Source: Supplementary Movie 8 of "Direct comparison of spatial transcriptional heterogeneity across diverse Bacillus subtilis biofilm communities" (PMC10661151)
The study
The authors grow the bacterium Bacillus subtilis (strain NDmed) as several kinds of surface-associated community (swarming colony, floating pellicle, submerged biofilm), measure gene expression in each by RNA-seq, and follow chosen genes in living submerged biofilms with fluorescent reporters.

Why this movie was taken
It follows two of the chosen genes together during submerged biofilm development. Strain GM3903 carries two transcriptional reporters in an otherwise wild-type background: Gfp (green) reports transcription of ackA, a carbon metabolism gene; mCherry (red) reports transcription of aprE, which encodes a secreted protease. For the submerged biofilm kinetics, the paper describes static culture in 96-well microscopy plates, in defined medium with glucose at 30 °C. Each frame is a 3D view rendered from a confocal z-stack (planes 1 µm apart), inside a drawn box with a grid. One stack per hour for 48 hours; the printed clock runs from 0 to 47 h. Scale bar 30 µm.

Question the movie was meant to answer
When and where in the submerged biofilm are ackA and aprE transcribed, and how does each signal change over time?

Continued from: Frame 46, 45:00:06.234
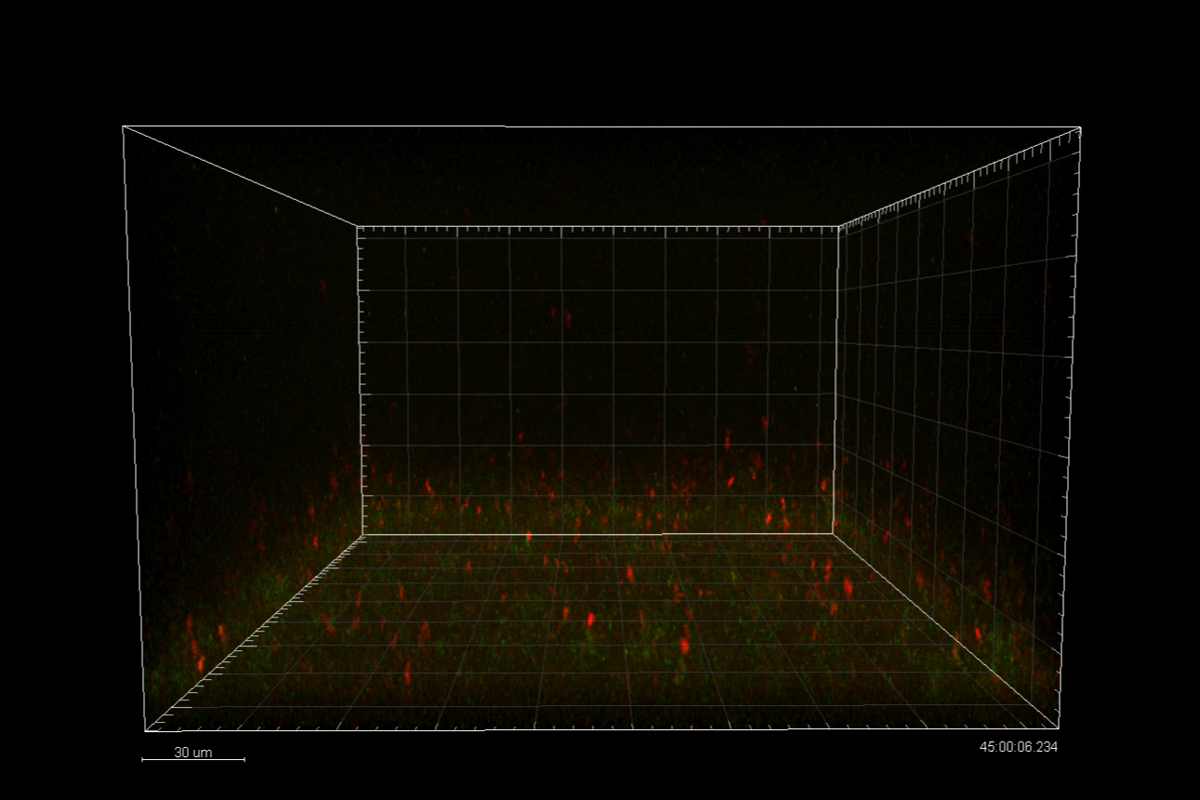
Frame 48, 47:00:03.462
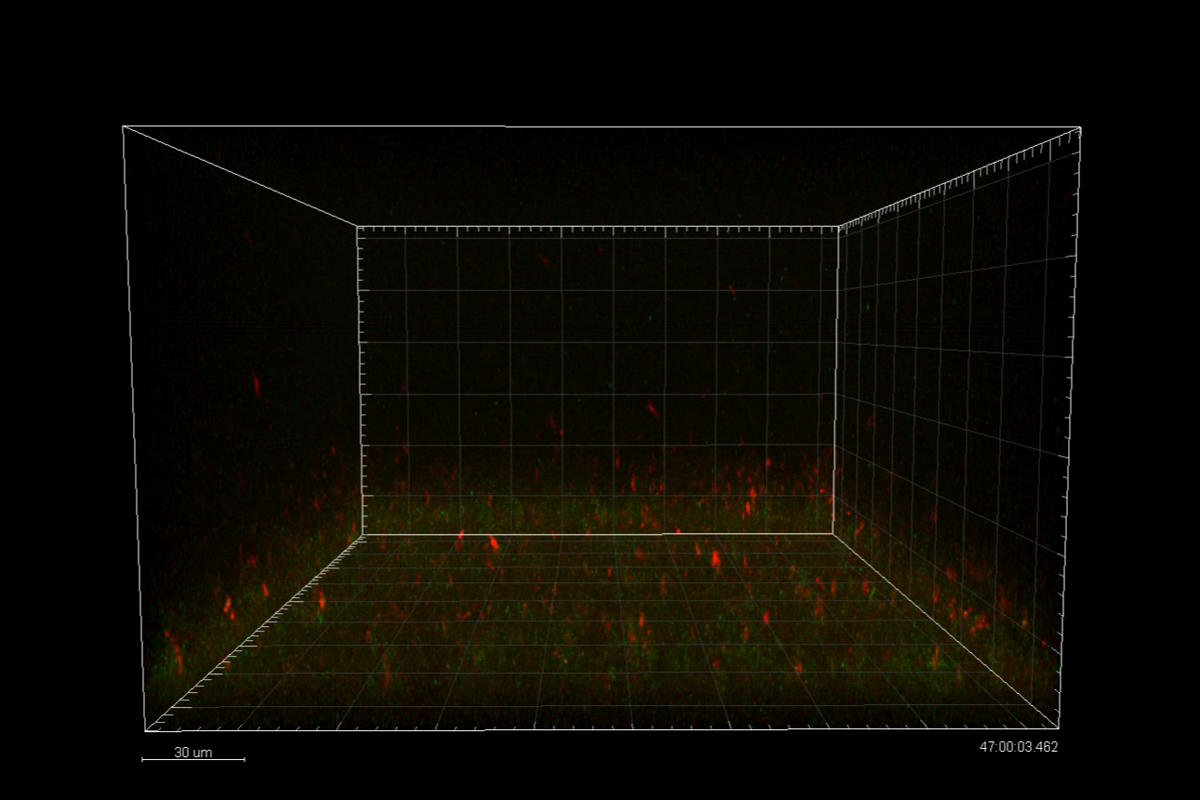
The community ends with strong aprE expressers mixed among weak ones over a low ackA-derived signal that is recovering slightly. Gfp over the base has crept up since its low at about 36 h and is a little higher again by 47 h, as a diffuse gain across the layer and in patches, without a similar rise in mCherry. Renewed or continuing low ackA transcription would fit, perhaps in cells fed by released nutrients, but more cells or accumulating autofluorescence could also explain it.

Intense mCherry-positive groups change little in number between 45 and 47 h, but most lie in new places. This is again turnover rather than another induction wave. The resident group toward the front of the base can still be followed, shifting by a few micrometres each hour, but its mCherry is now faint. Renewed division, photobleaching, lysis or loss of cells could all explain this; falling aprE transcription alone would not quickly dim stable mCherry. Sporulation could be under way in some late cells, but nothing here shows it.

A few elongated mCherry-positive bodies remain high in the liquid, without a sustained increase. Across the 48 hours, then, early ackA-derived signal gives way to late, uneven aprE expression; whether individual cells make that switch remains unresolved.

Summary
*B. subtilis* growing on glucose should transcribe ackA while excreting excess carbon as acetate, then derepress aprE as nutrients run down, so that secreted subtilisin can scavenge protein. The movie fits this order, although glucose, Spo0A and DegU were not measured.

The view is nearly dark at 0 h, probably because ackA is low rather than because the well is empty. Gfp-positive cells spread from about 3 h, fill the liquid by 5 h and are mostly on the base at 6 to 7 h. Bright clumps give way by 10 to 16 h to a fine-grained layer whose Gfp creeps up to a high at 21 h. Gfp then fades to a low at about 36 h and recovers slightly by 47 h.

Weak mCherry signal rises across the layer from about 10 to 36 h. Convincing strong aprE-expressing cells are rare at 25 to 26 h, scattered through the layer by 30 to 32 h, and increase steadily to 42 h. Thereafter they mostly change position without a sustained rise.

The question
The movie answers this partly. Timing is fairly clear at the community level: single ackA-expressing clumps are brightest at about 6 h, but Gfp summed over the layer is highest near 18 to 21 h and falls from 22 h. aprE-derived mCherry becomes widespread from about 30 h; from 36 h the weak level stops rising while a strong subset keeps growing until 42 h.

Location is coarser. Early ackA expression occurs in liquid and surface clumps, then mainly in the basal layer. aprE expression is scattered through that layer and reaches proportionally higher above it than Gfp does. Stable reporters, unlabelled total biomass and moving cells prevent exact shut-off times, per-cell rates or proof of individual switching; the weak layer-wide mCherry and the late Gfp gain could include autofluorescence.

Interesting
1. Late strong aprE expressers are a minority, mostly separate from Gfp-positive cells (42 to 47 h), whereas at 30 to 32 h many early ones carried both signals. Divided roles or staggered switching could explain this. Confidence in the heterogeneity is high, in its cause low. Test: track lineages with unstable reporters and a constitutive marker, with and without altered Spo0A or DegU activity.

2. Late mCherry extends higher above the base than Gfp. In colony biofilms, high expressers of the exoprotease gene bpr also lie near the top (PMC3917226). Nutrient or oxygen gradients, or dispersal of producers, could explain it. Confidence is moderate because perspective obscures height. Test: measure both signals per cell against depth, with oxygen sensing, and sample the liquid.

3. Before about 22 h, bodies and Gfp texture often shift together, so field drift or whole-layer sliding explains much of the apparent rearrangement. After about 26 h a doubly bright body hardly moves, yet many strong aprE groups relocate hourly while some stay. Anchored and mobile producers probably coexist; confidence is moderate. Test: image every few minutes with fixed beads, comparing matrix and motility mutants.

